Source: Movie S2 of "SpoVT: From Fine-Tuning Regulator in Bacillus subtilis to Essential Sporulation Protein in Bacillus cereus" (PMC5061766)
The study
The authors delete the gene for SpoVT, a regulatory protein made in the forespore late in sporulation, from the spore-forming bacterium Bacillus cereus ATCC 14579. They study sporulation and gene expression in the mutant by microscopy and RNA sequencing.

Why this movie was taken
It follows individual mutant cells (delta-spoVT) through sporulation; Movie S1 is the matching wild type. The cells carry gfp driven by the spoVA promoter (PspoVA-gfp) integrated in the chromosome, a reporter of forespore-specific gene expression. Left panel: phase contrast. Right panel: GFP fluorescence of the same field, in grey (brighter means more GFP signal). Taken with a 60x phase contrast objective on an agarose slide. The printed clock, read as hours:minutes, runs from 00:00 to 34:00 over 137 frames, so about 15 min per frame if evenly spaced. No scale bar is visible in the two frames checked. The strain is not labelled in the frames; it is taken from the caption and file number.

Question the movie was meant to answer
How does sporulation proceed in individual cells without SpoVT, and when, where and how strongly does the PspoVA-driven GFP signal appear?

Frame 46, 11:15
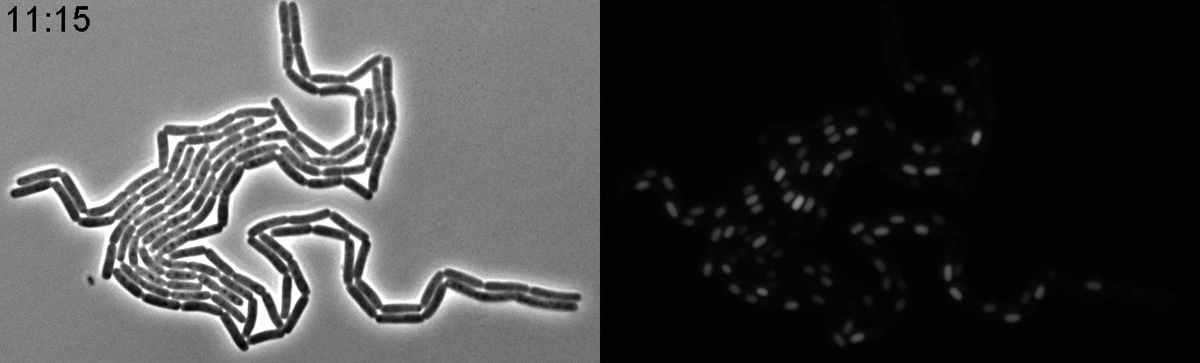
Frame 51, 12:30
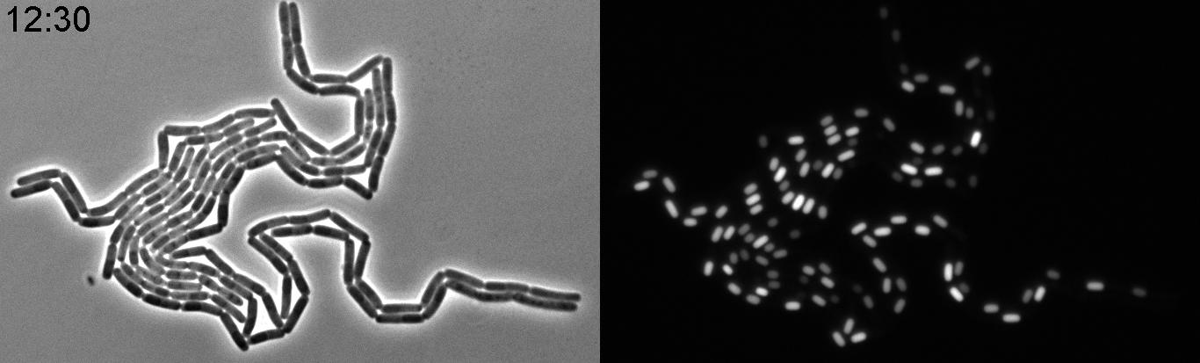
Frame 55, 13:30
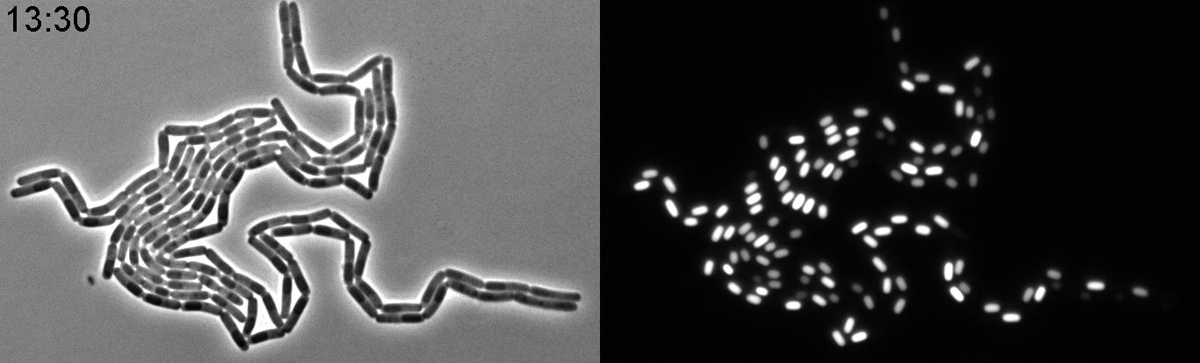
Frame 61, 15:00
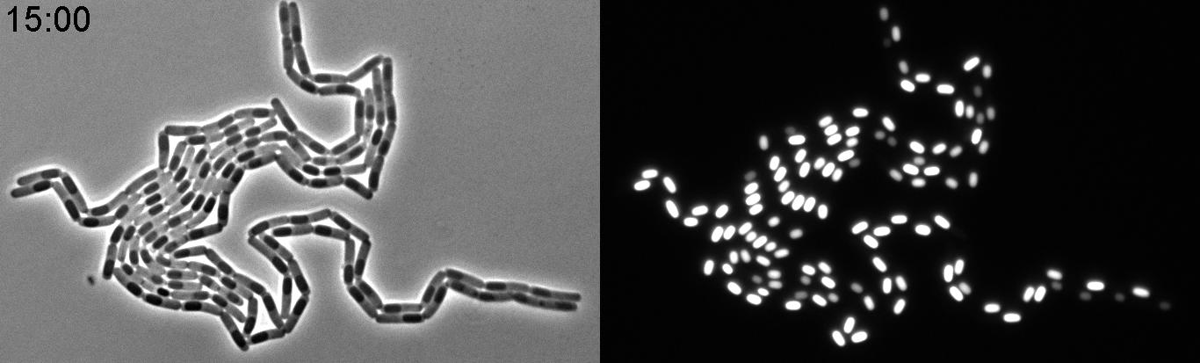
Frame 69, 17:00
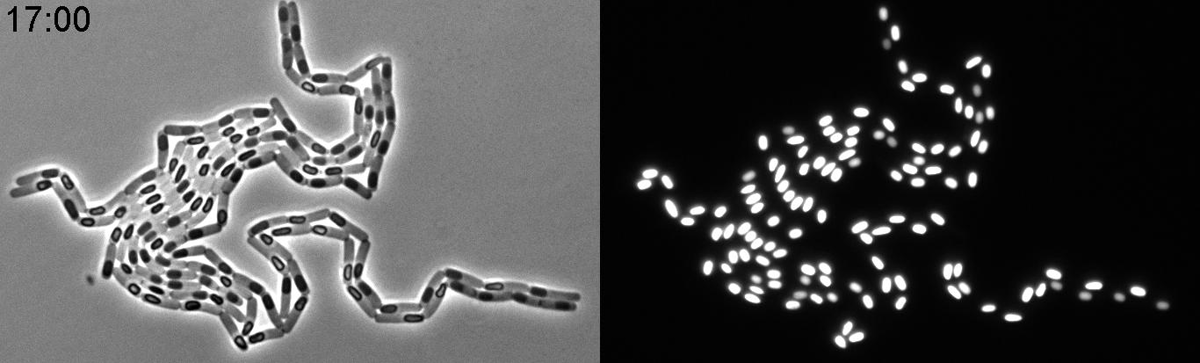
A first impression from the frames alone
The first forespores to switch on spoVA are the ones most often lost. Frames, as counted in the notes: 34 of 39 forespores lit by 10:45 were lost by 34:00, against 14 of 42 lit from 11:45 on. Late starters have had less time, but the entry spread is only a few hours and failures span about 16 h, so exposure alone seems too small an explanation. Inference: the dose of accumulated late forespore products, or the state of the cell at entry, may set the risk. Without SpoVT, sigma G-dependent genes that SpoVT normally represses could overaccumulate in early starters.

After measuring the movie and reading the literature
Earliest mutant forespores to start are lost most
In the single mutant colony filmed, 33 of 36 forespores that switched on a late spore gene by 10:45 broke down by 34:00, against 8 of 30 that switched it on from 11:45, and the difference remained at equal age and within groups sharing an early ancestor region.

First, what is missing: one mutant colony, clipped GFP, no exact pedigree, and no test of mechanism. The claim covers 121 forespores in this movie.

Sporulating cells without SpoVT build forespores, fill them with spoVA-driven GFP and lose many of them: the forespore opens, GFP floods the mother cell, and it lyses, as the paper reports. I asked which are lost.

Of 121 tracked, 79 were lost by 34 h. Lit by 10:45, 33 of 36 were lost; lit from 11:45, 8 of 30. All were followed at least 19.5 h after onset, so exposure does not explain this: at 15 h of age losses by thirds were 30/40, 23/40 and 10/41. Each later hour of onset cuts the hazard at equal age to 0.42 (block interval 0.25-0.57). Position and crowding leave it unchanged. Carrying each position back to the young colony and comparing only within ancestral regions leaves it too (beta -0.75 to -0.88, z -3.8 to -4.7). Thus the refutation named by the first reader was tried, with lineage as a regional proxy, and failed. The wild-type movie loses essentially none of 71-72.

Some results cut the other way. The first forespore to light survived. The middle third ends almost as badly as the early one (31/40 v 34/40). Among lost spores, onset barely affects age at loss. After 29 h the remaining early brighteners show no deaths (0 in 35 spore-hours) while late ones show 6 in 181.

Phase contrast shows a step in between. Forespores brighten before loss in 74 of 79, and usually darken about an hour before GFP escapes. The delay from onset to brightening is about 6 h in lost and 10 h in surviving forespores. With both in one model, the delay carries most of the prediction.

The first reader was right that exposure is too small. Dose is not supported: GFP rise rate adds nothing beside onset, though peak dose is clipped. Cell state at entry fits better. Darkening then release suits premature germination or core collapse; this is inference. A falling germinant in the pad (principle in PMC11077977) remains possible if susceptibility rises after brightening.

Nearest in print is B. subtilis, where early-formed spores germinate faster through a memory of entry (PMC5754360). I found no paper linking entry time to forespore loss in searches of open titles and abstracts.

Decisive tests: replicate colonies with pedigrees, unclipped GFP, a germinant-receptor deletion in this mutant, and medium exchange at mid-sporulation.

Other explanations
1. Exposure time only: rejected; difference remains at equal age with full follow-up. About 3%.
2. Dose or rate of forespore expression (first reader): GFP rise rate predicts loss alone (0.37 per SD) but not beside onset (0.01, SE 0.12); area likewise (0.13, SE 0.13). Peak dose is clipped, so this is weakened, not excluded. About 14%.
3. Germinant or nutrient in the pad falling with time, so early maturers meet more of it (principle in PMC11077977). A uniform trigger with equal susceptibility does not give the 5-9-fold death-rate difference at 23-29 h, but susceptibility growing with time since brightening could, and age, clock and brightening time cannot all be separated in one colony. About 23%.
4. Position, crowding or lineage: onset clusters in space (Moran 0.22) and among close ancestors (rho 0.1-0.37), crowding is weak (z 2.0), but none removes the association. The lineage test is regional, not a pedigree. About 3%.
5. Tracking, threshold, glare or bleaching artefact: survivors and doubtful tracks inspected, threshold-robust, and loss goes with GFP filling the mother cell. About 2%.

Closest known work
Nearest opened: PMC5754360 (Mutlu 2018, keyword passages). In wild-type B. subtilis, early-formed spores germinate about twice as fast with L-alanine and revive more often, through a memory of entry with Ald as one determinant. Same: entry timing predicts a germination-related fate, with no obvious spatial pattern. Differs: finished spores given nutrients, classes about 10 h apart, early spores do better. 
PMC11077977 (2024, keyword passages): uncleared alanine and valine cause premature germination through GerA in Ald- B. subtilis, including darkening inside the mother cell; no ranking by entry time in the passages read.
PMC5061766 (source, opened): same loss, no timing link.
PMC7784978 and PMC7352945: not opened, abstract openings only.
Left as new: in unfinished B. cereus forespores without SpoVT, onset differences of 1-3 h predict loss at equal age, with a longer onset-to-brightening delay in survivors.

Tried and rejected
Two segmentations were wrong (109 merged, 135 split objects); corrected to 121 by merging 14 pairs by eye. Peak GFP clipped at 255. Rise rate and area: no independent effect. Brightness level after brightening: not predictive. Loss does not cluster in space (Moran 0.003). Sibling-like pairs do not clearly share fate (0.53-0.64, null up to 0.64-0.65). Wild-type onset-to-brightening delay showed no link (rho -0.06, n=65), but phase alignment sat at the search edge, so it is not relied on either way. Two automatic standard errors were degenerate (a check centre+20; a check unstratified); a check is used for the latter. Optical flow past frame 12 loses cells at chain ends (65% on cells at frame 9).

